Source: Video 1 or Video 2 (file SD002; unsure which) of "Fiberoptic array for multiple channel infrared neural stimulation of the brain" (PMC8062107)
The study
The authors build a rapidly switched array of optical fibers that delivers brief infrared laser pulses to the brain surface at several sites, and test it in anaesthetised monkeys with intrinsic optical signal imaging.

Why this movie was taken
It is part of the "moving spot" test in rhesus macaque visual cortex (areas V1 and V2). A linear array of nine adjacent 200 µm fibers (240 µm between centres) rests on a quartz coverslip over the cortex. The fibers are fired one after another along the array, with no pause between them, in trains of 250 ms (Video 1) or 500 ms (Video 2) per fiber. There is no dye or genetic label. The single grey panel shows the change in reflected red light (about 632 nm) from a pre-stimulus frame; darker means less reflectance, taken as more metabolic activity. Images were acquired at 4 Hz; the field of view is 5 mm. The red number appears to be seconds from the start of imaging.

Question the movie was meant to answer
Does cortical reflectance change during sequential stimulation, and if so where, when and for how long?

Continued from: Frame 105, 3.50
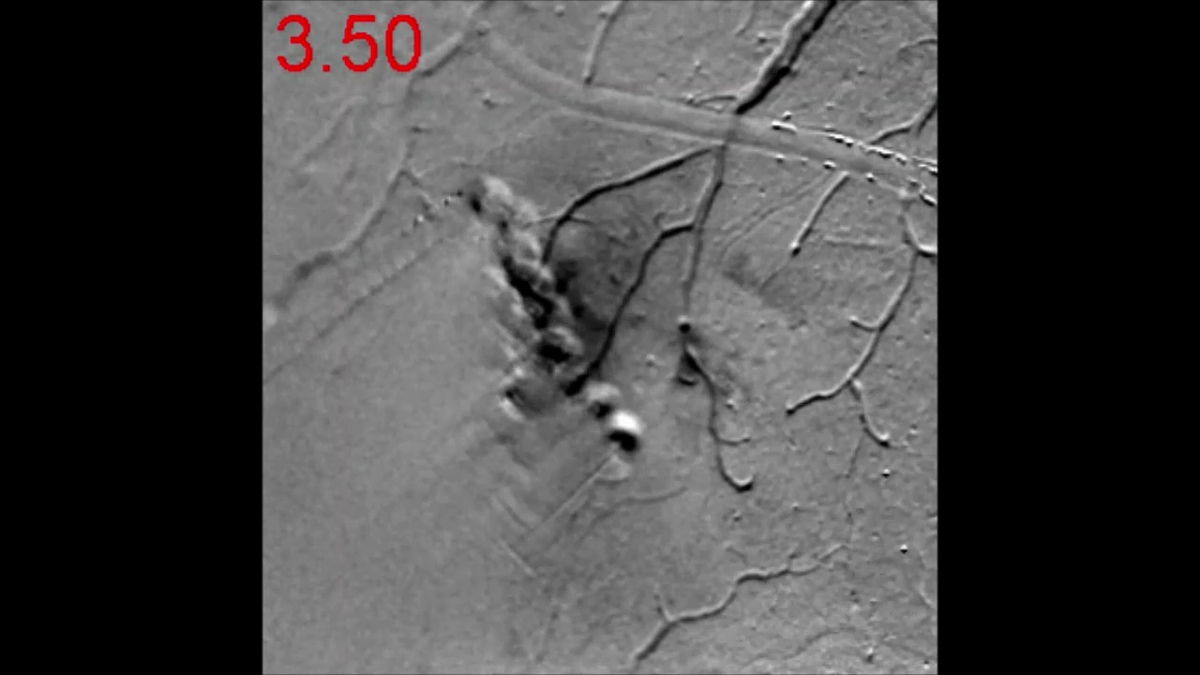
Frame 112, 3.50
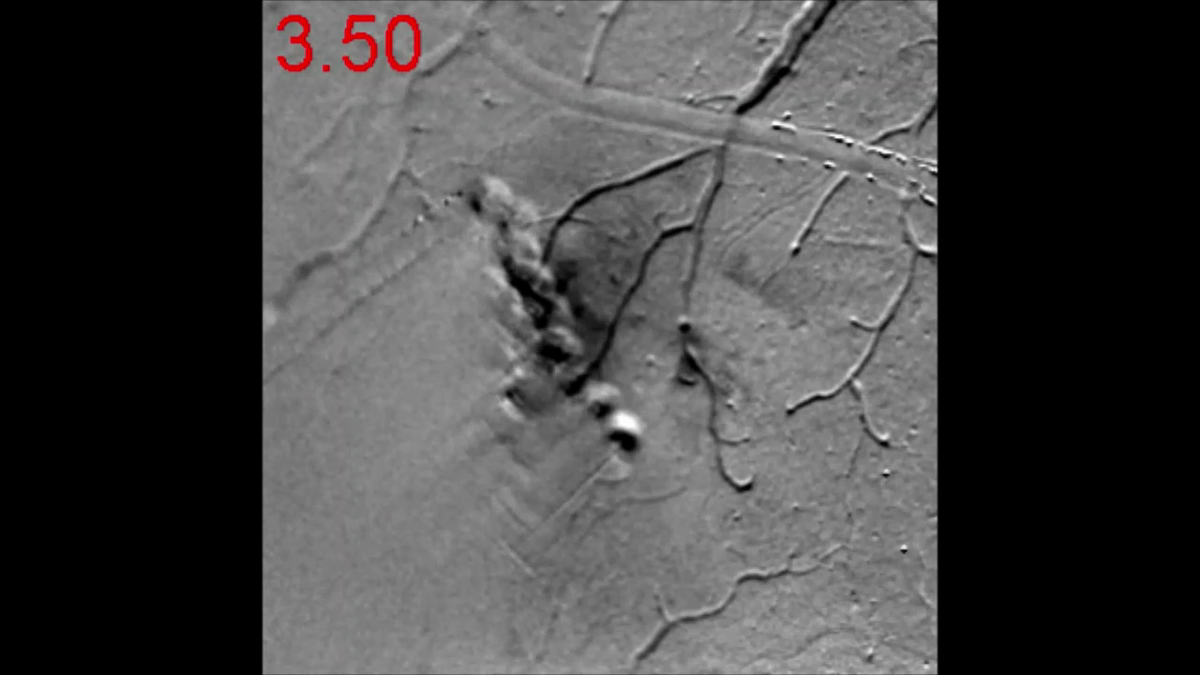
The cortex shows no new physiological change here, because the clock stays at 3.50 and the vessels, fibers and dark patches keep the same pattern. The 4 Hz recording has probably not advanced to its next sample, so this stillness cannot show that oxygen use has reached a plateau or that recovery has paused.

The held view does help separate tissue signals from optical ones. The soft halo between the two pial branches, next to the upper-middle fibers, grades smoothly into its surroundings, as deoxyhaemoglobin spread through a capillary bed should. A fainter dark patch farther from the array, beyond the vessel that the lower pial branch joins, ends along a nearly straight border. Capillary supply would rarely produce such an edge, so it is more likely a shadow or a coverslip or fluid boundary than a second active site.

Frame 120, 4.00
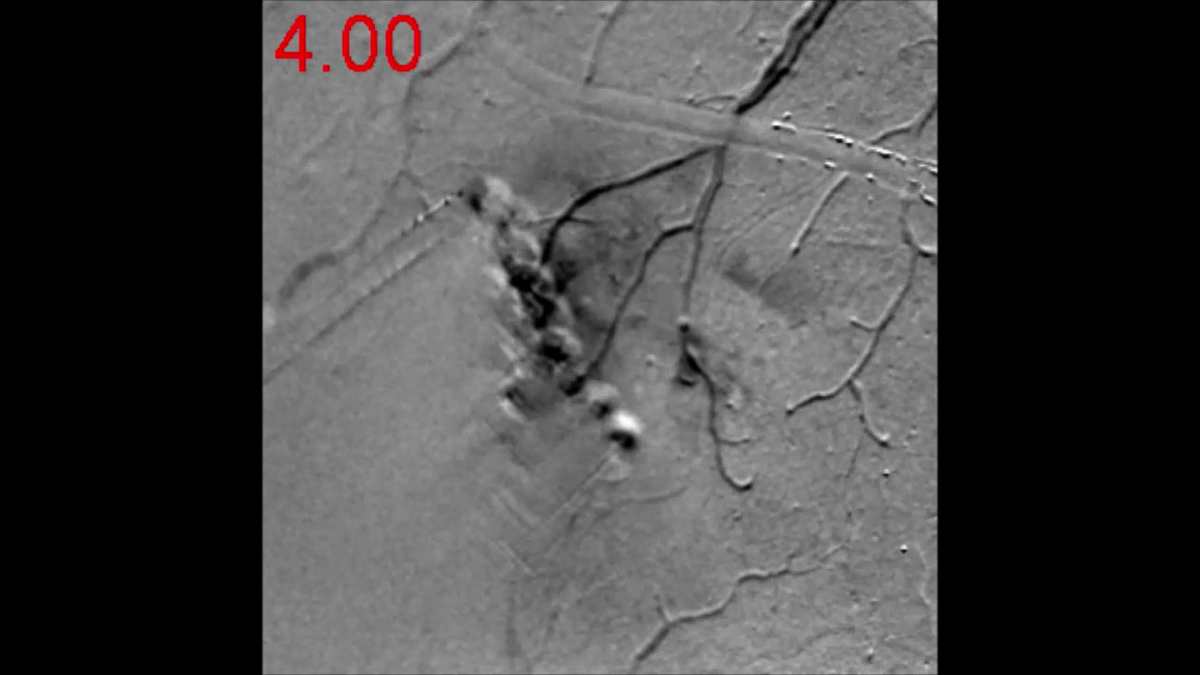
The cortex between the two pial branches is probably recovering, with the response now weighted toward the upper fibers. The soft halo there pales by 3.75, most clearly beside the middle fibers, and stays paler at 4.00. The lower pial branch thins and lightens over the same steps, while the upper branch stays dark. Oxygenated blood reaching the earlier sites could cause this, and a smaller load of deoxyhaemoglobin would suit the lower branch if it is a venule. Residual heat loss fits only the tissue nearest the fibers.

Beyond the upper branch, toward the large vessel, the diffuse darkening persists and looks slightly deeper near the array's top end. Early sites fading as late ones hold supports a travelling response with a tail of a second or more. Some motion remains, because a straight fiber outline brightens and several vessels lose edge contrast by 4.00. The straight-bordered patch far from the array also deepens, so it is not a fixed shadow, though a shifting boundary still fits.

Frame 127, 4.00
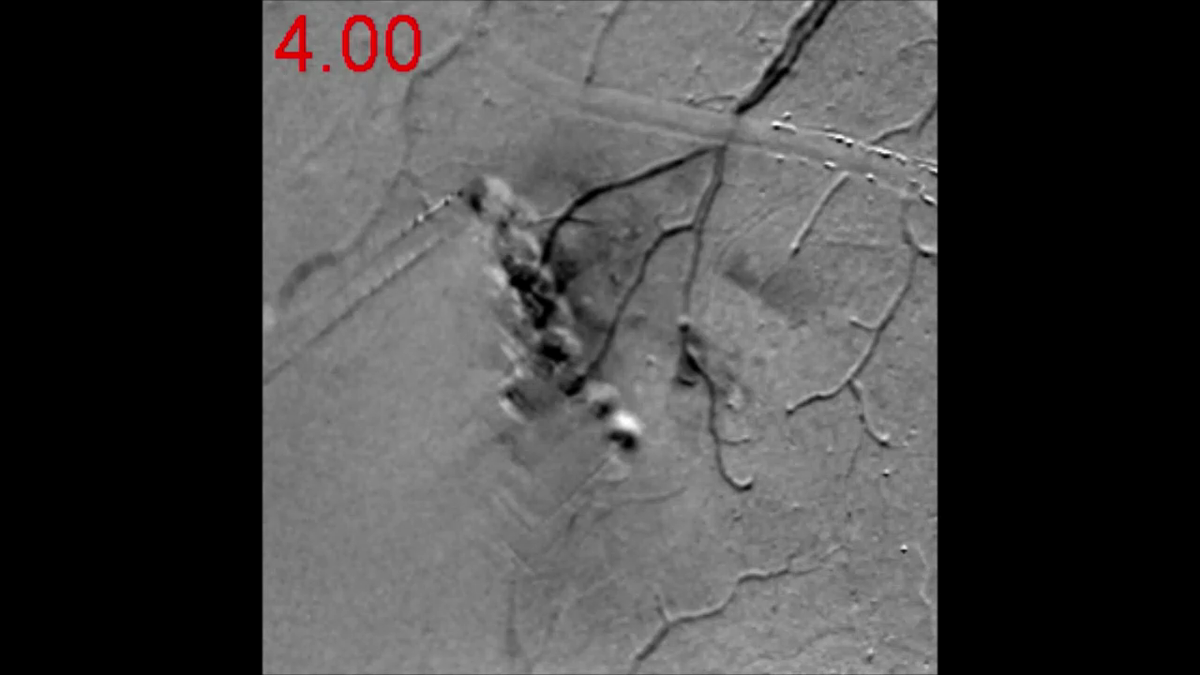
The cortex shows no new physiological change, because the clock stays at 4.00 and the tissue, vessels and fibers keep the same pattern. The camera's next sample has probably not been reached, so this pause says nothing about whether oxygen use is holding or recovering.

The held view does show where the remaining response lies. The darkest tissue outside the fiber chain is a small wedge where the upper pial branch meets the array, and it fades into the paler halo between the branches. A late-stimulated site still rich in deoxyhaemoglobin would look like this, though residual heat or a fiber-edge effect could contribute so close to the tips.

The upper branch stays dark all the way to the large vessel, and the vessel beyond that crossing is dark too. Motion alone explains this poorly: near 1.0, when distant vessels carried edges of similar strength, both were light. Venous drainage of deoxygenated blood from the stimulated cortex probably links them, although a wider blood-volume change could look similar and no flow direction is visible.

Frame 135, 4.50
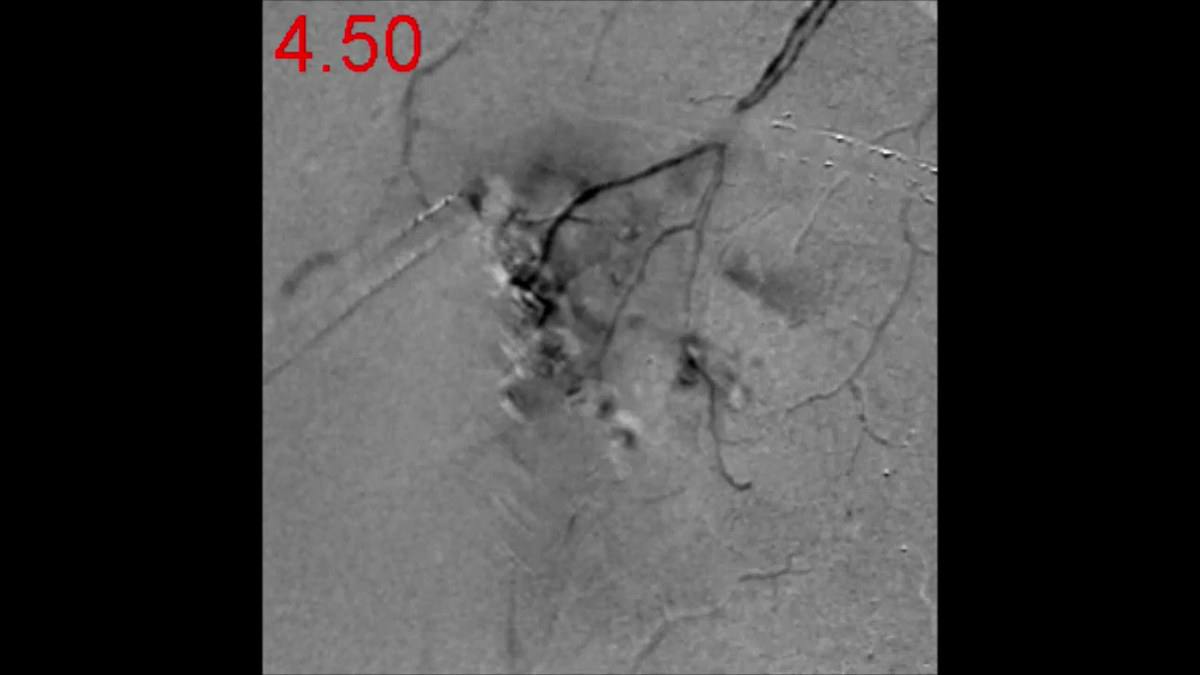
The cortex beside the array's top end is probably now the main site of oxygen use. The diffuse darkening between the upper pial branch and the large vessel deepens slightly by 4.25, then more clearly by 4.50, when it spreads to nearly 1 mm across with a darker focus close to the branch. Meanwhile the wedge where that branch meets the array pales, so the response has moved on from the upper-middle sites. Arrival at the last fibers about now would suit 500 ms trains, if stimulation began near clock zero.

The brain swings back toward its reference position by 4.50: the large vessel's outline, distant branches and the lowest fiber tips lose contrast together. The patch grows as those edges fade, which argues against motion. The lower branch fades too, but the upper one stays nearly black, which supports a local blood change in it; deoxygenated drainage or greater blood volume could explain it. The forked vessel keeps blurred dark spots, so recovery there is incomplete or partly optical.

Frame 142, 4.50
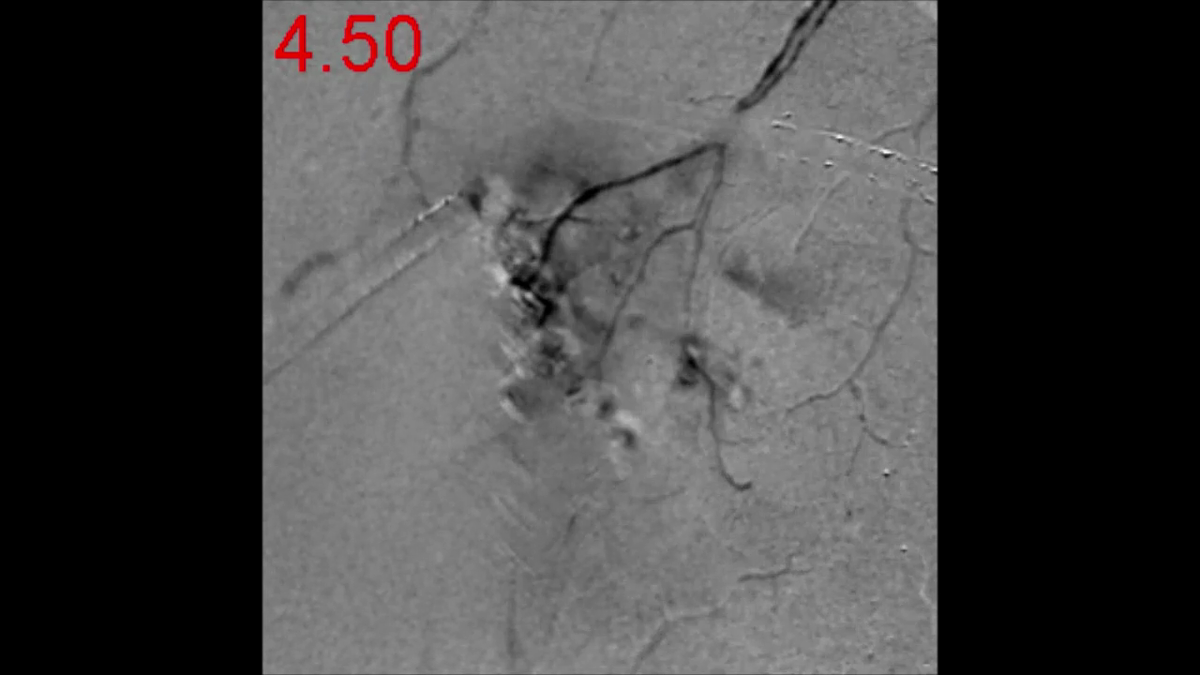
The cortex shows no new physiological change, because the clock stays at 4.50 and tissue, vessels and fibers keep the same pattern. The pause therefore cannot show whether oxygen use near the array's top end has peaked.

The held view does add a clue about the vessels. The vessel beyond the large vessel, in line with the dark upper branch, has two dark margins around a paler centre. Sliding sideways should darken one margin and lighten the other, whereas a vessel that has widened since the reference frame would darken both. Dilation is therefore possible, but two vessels running side by side or a focus change could look similar. The upper branch is instead dark across its width, which better suits more blood or more deoxyhaemoglobin within it. Neither vessel reveals its flow direction, so drainage from the active patch remains a guess.

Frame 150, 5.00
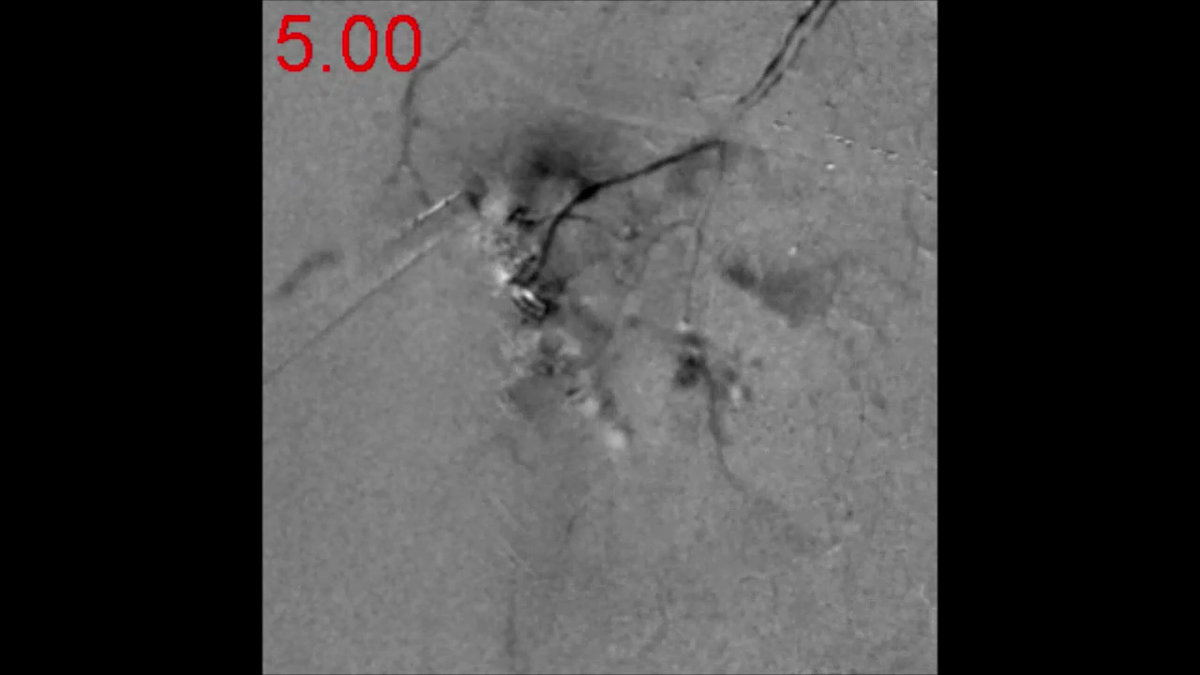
The cortex beside the array's top end is probably still accumulating deoxyhaemoglobin or blood volume, as its patch deepens at 4.75 and again at 5.00. A dark core about 0.3 mm wide now stands inside the softer halo, just beyond the upper pial branch. Nine 500 ms trains starting near clock zero would end at about 4.5, so this late growth could be haemoglobin's lag, but stimulus timing remains unmarked. Heat may add near the tips, but the wide halo suits a blood response better.

The brain moves closer to its reference position: distant vessels fade strongly by 4.75 and stay faint at 5.00. The patch strengthens meanwhile, so motion does not explain it. The lower branch nearly vanishes. It is paler than at 2.0, when motion was similarly small, so part of its fading is probably real recovery, with less deoxygenated or lower-volume blood inside it. The double-margined vessel also thins, weakening the dilation idea. The upper branch stays dark, supporting a local blood change. The forked vessel's spots and the straight-bordered patch persist, so motion alone cannot explain them either.

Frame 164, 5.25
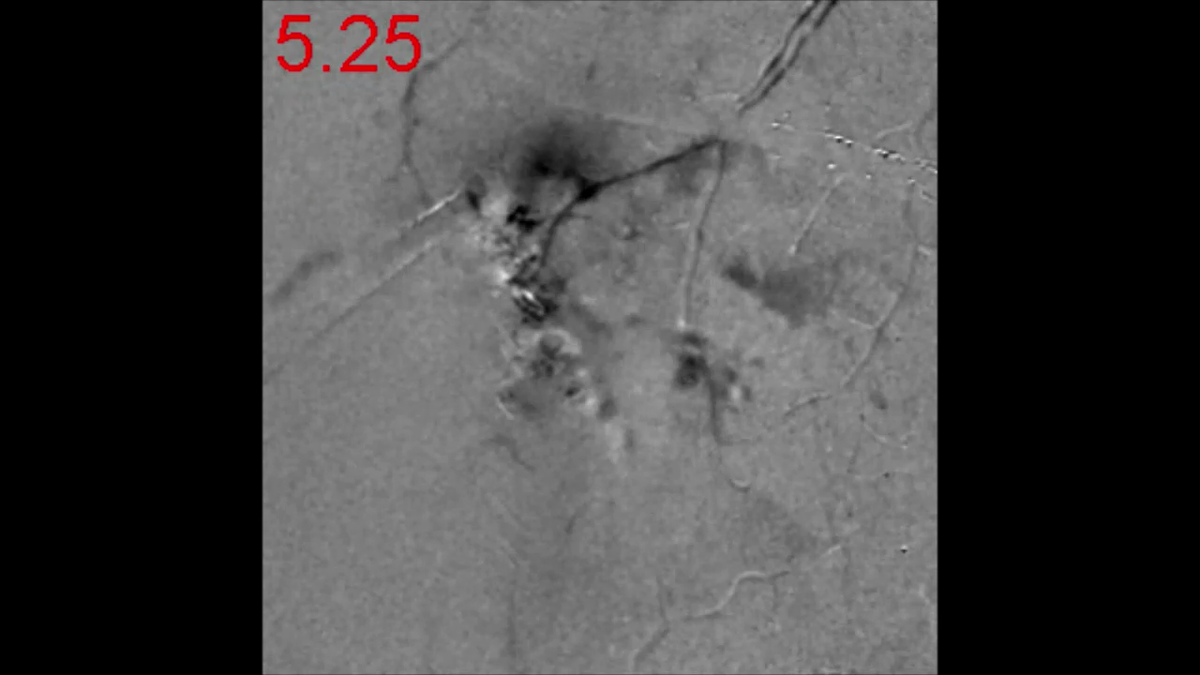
The cortex beside the array's top end is probably still accumulating deoxyhaemoglobin or blood volume. Its patch deepens in this one sample, and the dark core widens inside a soft halo that hardly spreads. If 500 ms trains began near clock zero, this growth falls after the last fiber and would reflect haemoglobin's lag. Residual heat should be fading by then, so it poorly explains a deepening core.

The upper pial branch stays dark between its fork and the large vessel, but its stretch toward the upper-middle fibers thins and pales. If this is a venule, earlier-stimulated tissue may now be sending it less deoxygenated blood while the newer patch keeps the rest dark.

Motion is a serious alternative for that stretch: the brain shifts again, giving distant vessels and the one descending from the large-vessel junction fresh paired edges, while the small arched vessel between them vanishes. The one-signed patch is harder to explain by such a shift.

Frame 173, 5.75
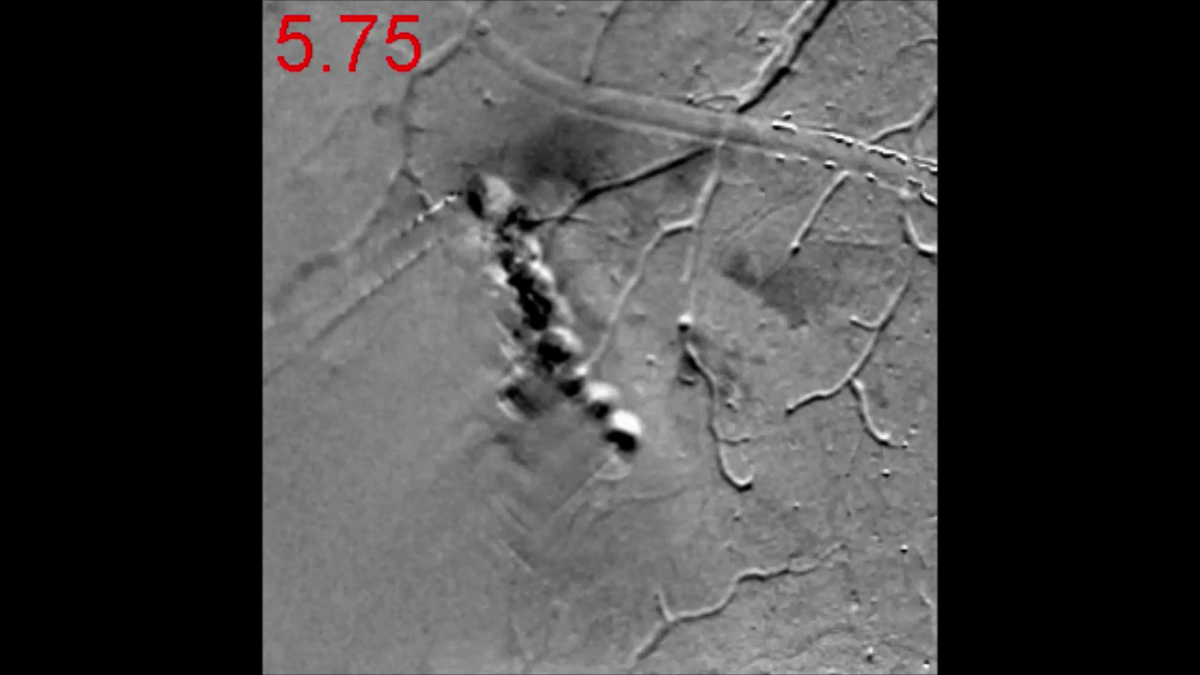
The cortex beside the array's top end probably begins to recover. Its patch holds at 5.50, then pales modestly by 5.75, when the dark core softens but remains visible inside its grey halo. The brain and array move again in this step, so some of the drop could be optical. A small first loss of deoxyhaemoglobin or blood volume fits as well, and residual heat should be a minor factor if the last train ended near 4.5.

The movement looks respiratory: strong paired vessel edges near 0.5, between 3.0 and 3.25, and now at 5.75 suggest a cycle of about 2.7 s, too slow for the pulse, although 4 Hz sampling could alias a heartbeat. The forked vessel's dark spots weaken at this phase again, so they are partly optical.

Comparing similar phases helps. The lower branch, dark near 3.0, is now pale to the fibers, as it was before the response reached it, so less deoxygenated or lower-volume blood fits. The cortex beside the lower fibers has also become slightly paler than at the start, which could be oxygenated blood arriving in excess, although the shifting fiber tips could scatter more light there. The upper branch stays dark but gains a light margin, so some local blood change probably persists there.

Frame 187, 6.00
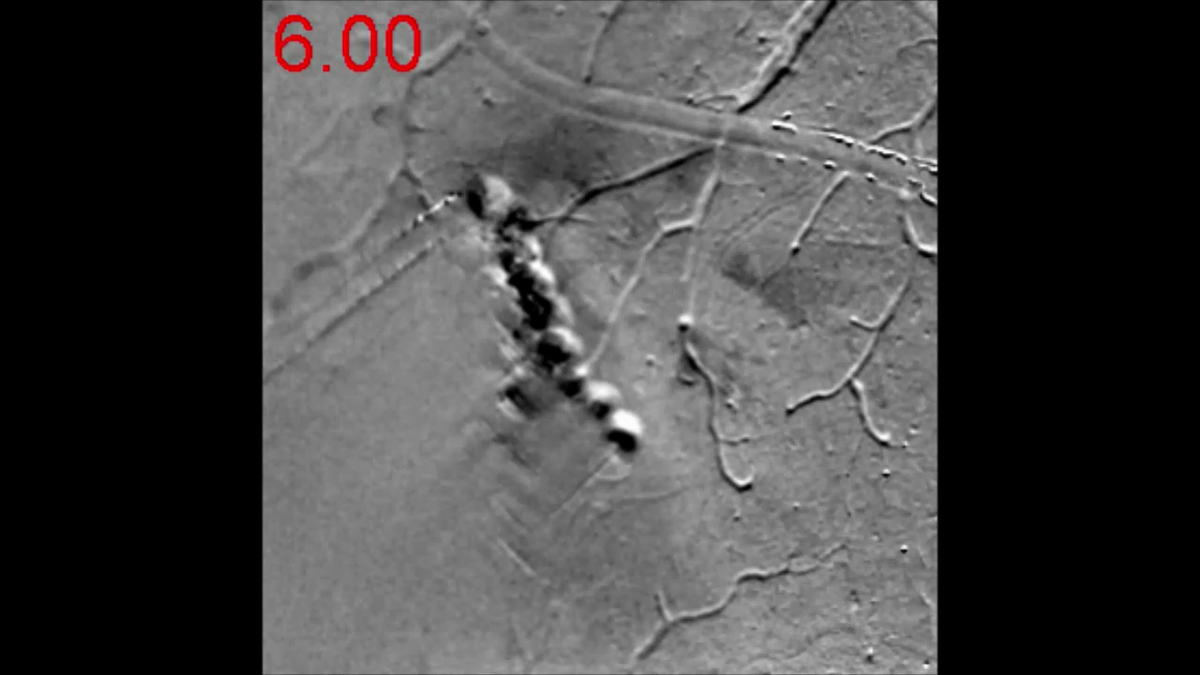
The cortex beside the array's top end is probably recovering, as oxygenated blood replaces deoxyhaemoglobin or local blood volume falls. The remaining dark core of its patch pales in this one sample, leaving a weaker, more even halo between the upper branch and the large vessel. Pial vessels and fiber tips keep almost the same edges meanwhile, so fresh motion explains little of this step. The same gradual fade followed the movement at 3.00, so a breathing-linked optical effect is not fully excluded. Lingering heat could matter only close to the tips.

The upper branch stays dark across most of its length while the tissue beside it pales. If it is a venule, it may still be carrying deoxygenated blood from the patch, although its light margin shows that motion contributes. The cortex beside the lower fibers, the first to darken, stays lighter than it was at the start, and the lower branch is light too. Both would fit a delayed excess of oxygenated blood at the earliest sites, but tissue just past the array's lower end is lighter as well, so an optical contribution from the shifted fibers cannot be excluded.

